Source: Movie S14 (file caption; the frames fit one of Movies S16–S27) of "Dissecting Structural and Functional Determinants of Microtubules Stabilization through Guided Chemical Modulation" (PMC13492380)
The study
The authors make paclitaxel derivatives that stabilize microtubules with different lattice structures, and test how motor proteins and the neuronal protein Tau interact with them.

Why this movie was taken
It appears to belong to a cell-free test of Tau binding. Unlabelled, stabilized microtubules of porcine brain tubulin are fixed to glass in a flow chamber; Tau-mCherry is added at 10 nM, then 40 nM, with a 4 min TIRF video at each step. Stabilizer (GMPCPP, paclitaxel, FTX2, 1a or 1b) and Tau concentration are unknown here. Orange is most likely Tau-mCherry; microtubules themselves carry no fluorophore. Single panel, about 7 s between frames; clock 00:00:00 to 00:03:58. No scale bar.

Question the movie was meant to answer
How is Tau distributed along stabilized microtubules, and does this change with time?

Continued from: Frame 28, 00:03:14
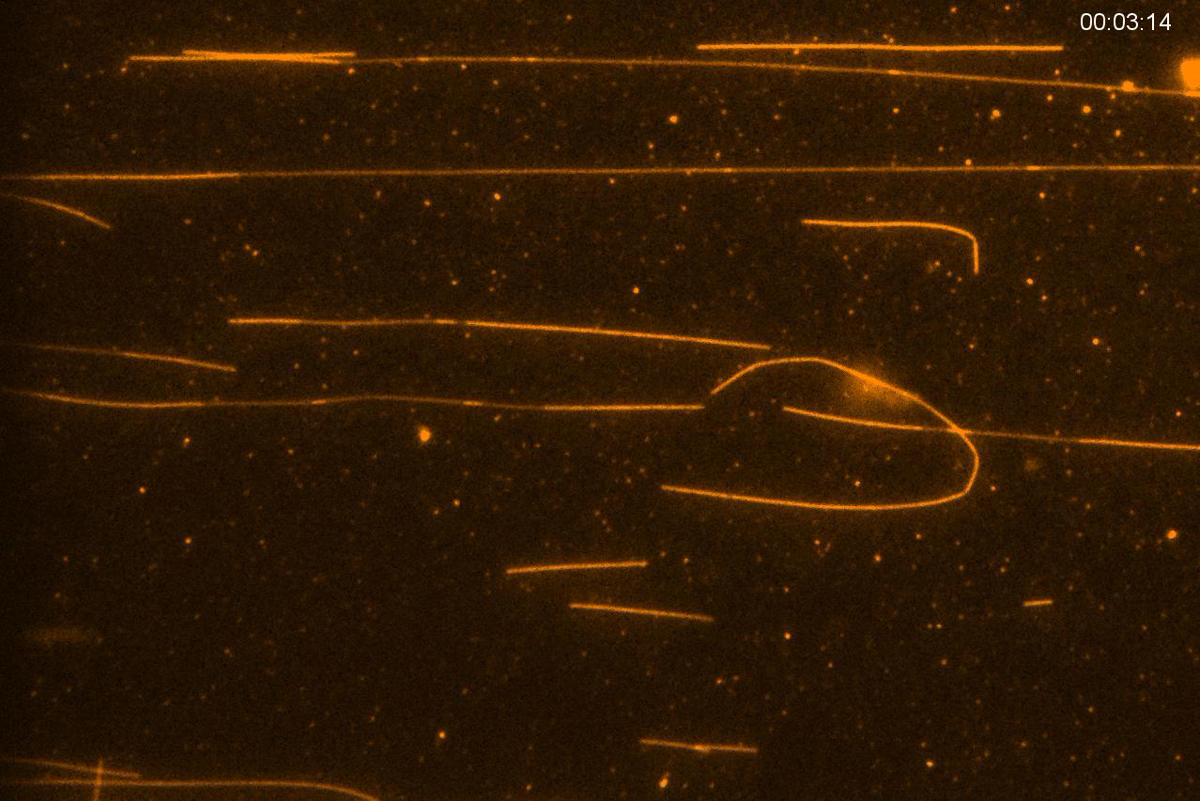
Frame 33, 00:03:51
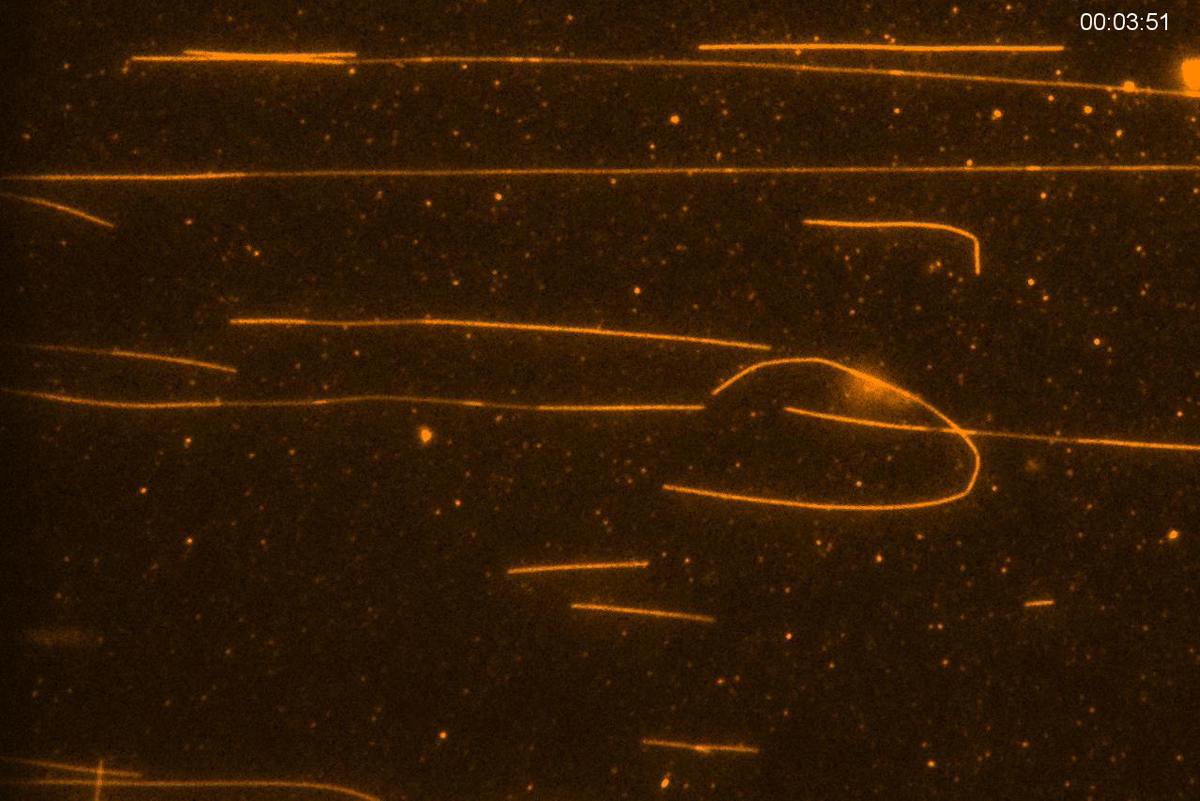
Tau's dense segments keep growing from their edges, but most of them now only creep. On the upper of the two long filaments ending near the hairpin, the new patch joins the middle patch between 00:03:14 and 00:03:29 as the seam between them fills, so dense Tau now runs unbroken from the tip through both. The outer edge of this joined stretch spreads a further micrometre or so by about 00:03:29 and then almost stops, and the far-end segment gains less than 0.5 µm, so a long sparse stretch remains between them. On the lower filament, the segment far from the hairpin advances about 1.3 µm into sparse lattice and the tip segment about half as far, while the two small patches barely change.

Edges on the crossing filament hardly move, and the one on the very long straight microtubule creeps about 0.6 µm. Because some edges still advance while others stall, local lattice state probably limits growth more than a general shortage of Tau. Sparse and dense lattice still coexist with abrupt boundaries, so Tau coverage has not clearly reached a steady state. The hairpin and bent filament hold their shape and their dense coat, with no sign of Tau loss.

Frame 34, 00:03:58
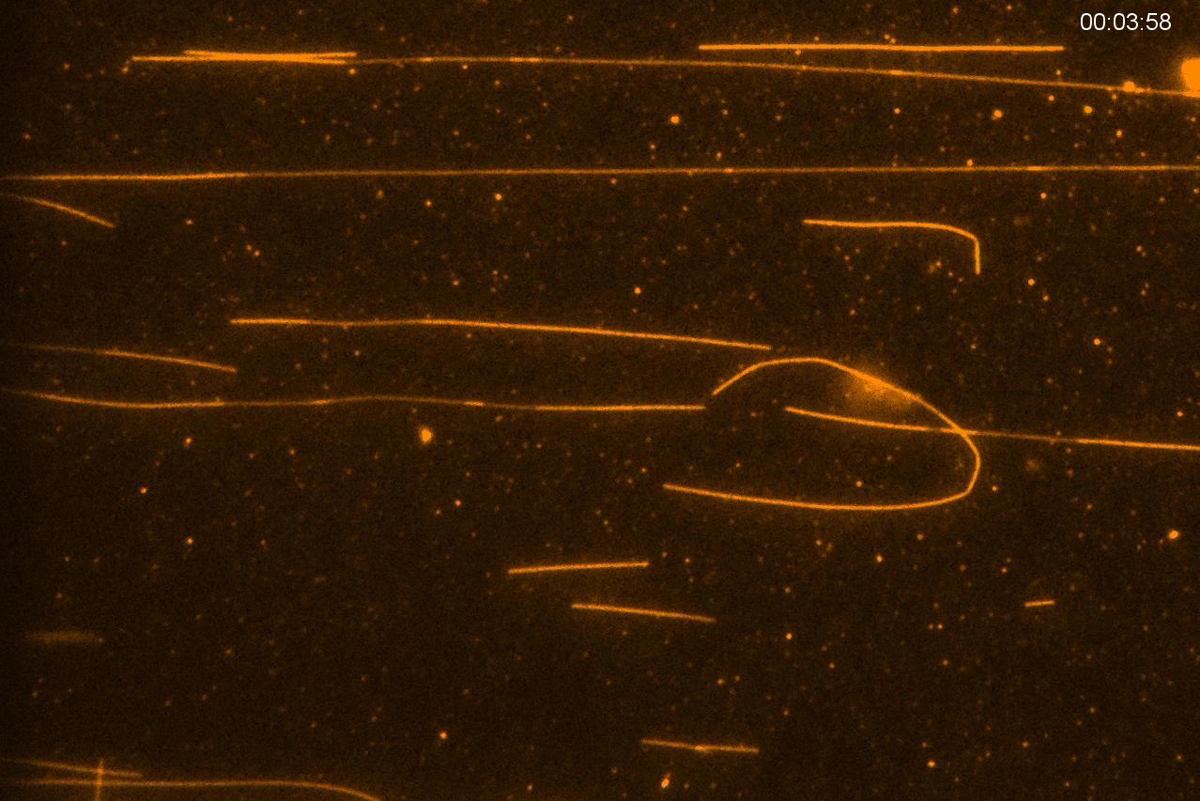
Tau's distribution is almost unchanged over these last seven seconds. The dense edges beside sparse lattice on the very long straight microtubule and on the lower filament near the hairpin shift by, at most, a barely resolvable step, too small to count as growth alone. The hairpin and bent filament keep their shape and dense coat.

The microtubule that blurred earlier sharpens slightly along the same line. It is probably still tethered and fluctuating toward the glass. It still carries Tau, which fits height, not unbinding, as the cause of its dimming.

Across the movie, Tau changes from separated dense segments to longer, merged ones. Most of the gain is growth at sharp boundaries, but new patches also started within sparse lattice on several microtubules and then spread both ways. This fits cooperative envelopes on a lattice that permits them, most likely a paclitaxel one, although lattice compaction was not measured directly. Sparse lattice still persists beside dense segments, so whether coverage would plateau or continue to spread is unresolved.

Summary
Tau in solution coats stabilized microtubules in two states: a sparse, continuous layer and dense segments with abrupt ends. Both exist at 00:00:00 because these same microtubules had already met Tau in an earlier recording, most likely the 10 nM step; this is most likely the 40 nM step on paclitaxel-stabilized microtubules. Dense segments lengthen from their edges into sparse lattice, probably because Tau is retained better beside Tau already bound. New patches also start within sparse lattice on five microtubules, between 00:00:21 and 00:03:07, then spread, joining dense Tau beside them on four. The bent filament's last gap fills by 00:00:21, and the segmented filament near the top is continuous by about 00:01:26. On the upper long filament ending near the hairpin, the tip segment joins the middle patch by 00:03:14, and a new patch beyond it joins by 00:03:29. Dense Tau also enters from beyond the field on the very long straight microtubule, the lower long filament and the crossing filament. Most edges only creep after about 00:03:14. The hairpin's arch changes shape while densely coated, through compaction, glass release or both. No dense segment visibly retreats or dissolves. This behaviour resembles the cooperative Tau envelopes described elsewhere.

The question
Tau is distributed unevenly, as dense segments separated by sparsely coated lattice (00:00:00), and this changes with time: segments lengthen and merge (compare 00:00:00, 00:00:21, 00:02:09 and 00:03:14), with sparse stretches still present at 00:03:58. Boundary growth gives most of the gain; nucleation adds new patches. In a companion recording that is most likely GMPCPP microtubules, Tau stays a faint, even coat without sharp segments, which supports lattice state as a control, as in other work (PMC13619133). The labels are inferred from the order of the files and the shared field, so the stabilizer and Tau concentration are likely rather than certain. Lattice spacing and final coverage remain unmeasured.

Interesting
1. Microtubules that gain dense Tau seem to shorten. The upper long filament ends about 0.8 µm (1.8%) shorter, the segmented one about 1%, and two short ones about 2–4%, while the bent filament, filled by 00:00:21, then keeps its length. Tau may compact the lattice; I am moderately sure, since the changes are small and tilt could mimic them. Test: track fiducial marks along labelled tubulin, with and without Tau.

2. One microtubule parted into the lower long filament and the hairpin at about 00:01:45 of the earlier recording, just as dense Tau grew on both sides of the gap. Compaction between fixed anchors could pull a filament apart; light damage could too. The separation is clear, its cause a guess. Test: compare breakage with and without Tau, and on GMPCPP lattices.

3. Facing edges of one gap advance unequally, from about 150 nm/s to a near stall, and speeds change with time. Polarity alone is unlikely to set the rate; local lattice state may. I am fairly sure of the asymmetry. Test: polarity-marked microtubules, then wash out Tau and re-add it to see whether edges stall and new patches start at the same sites.

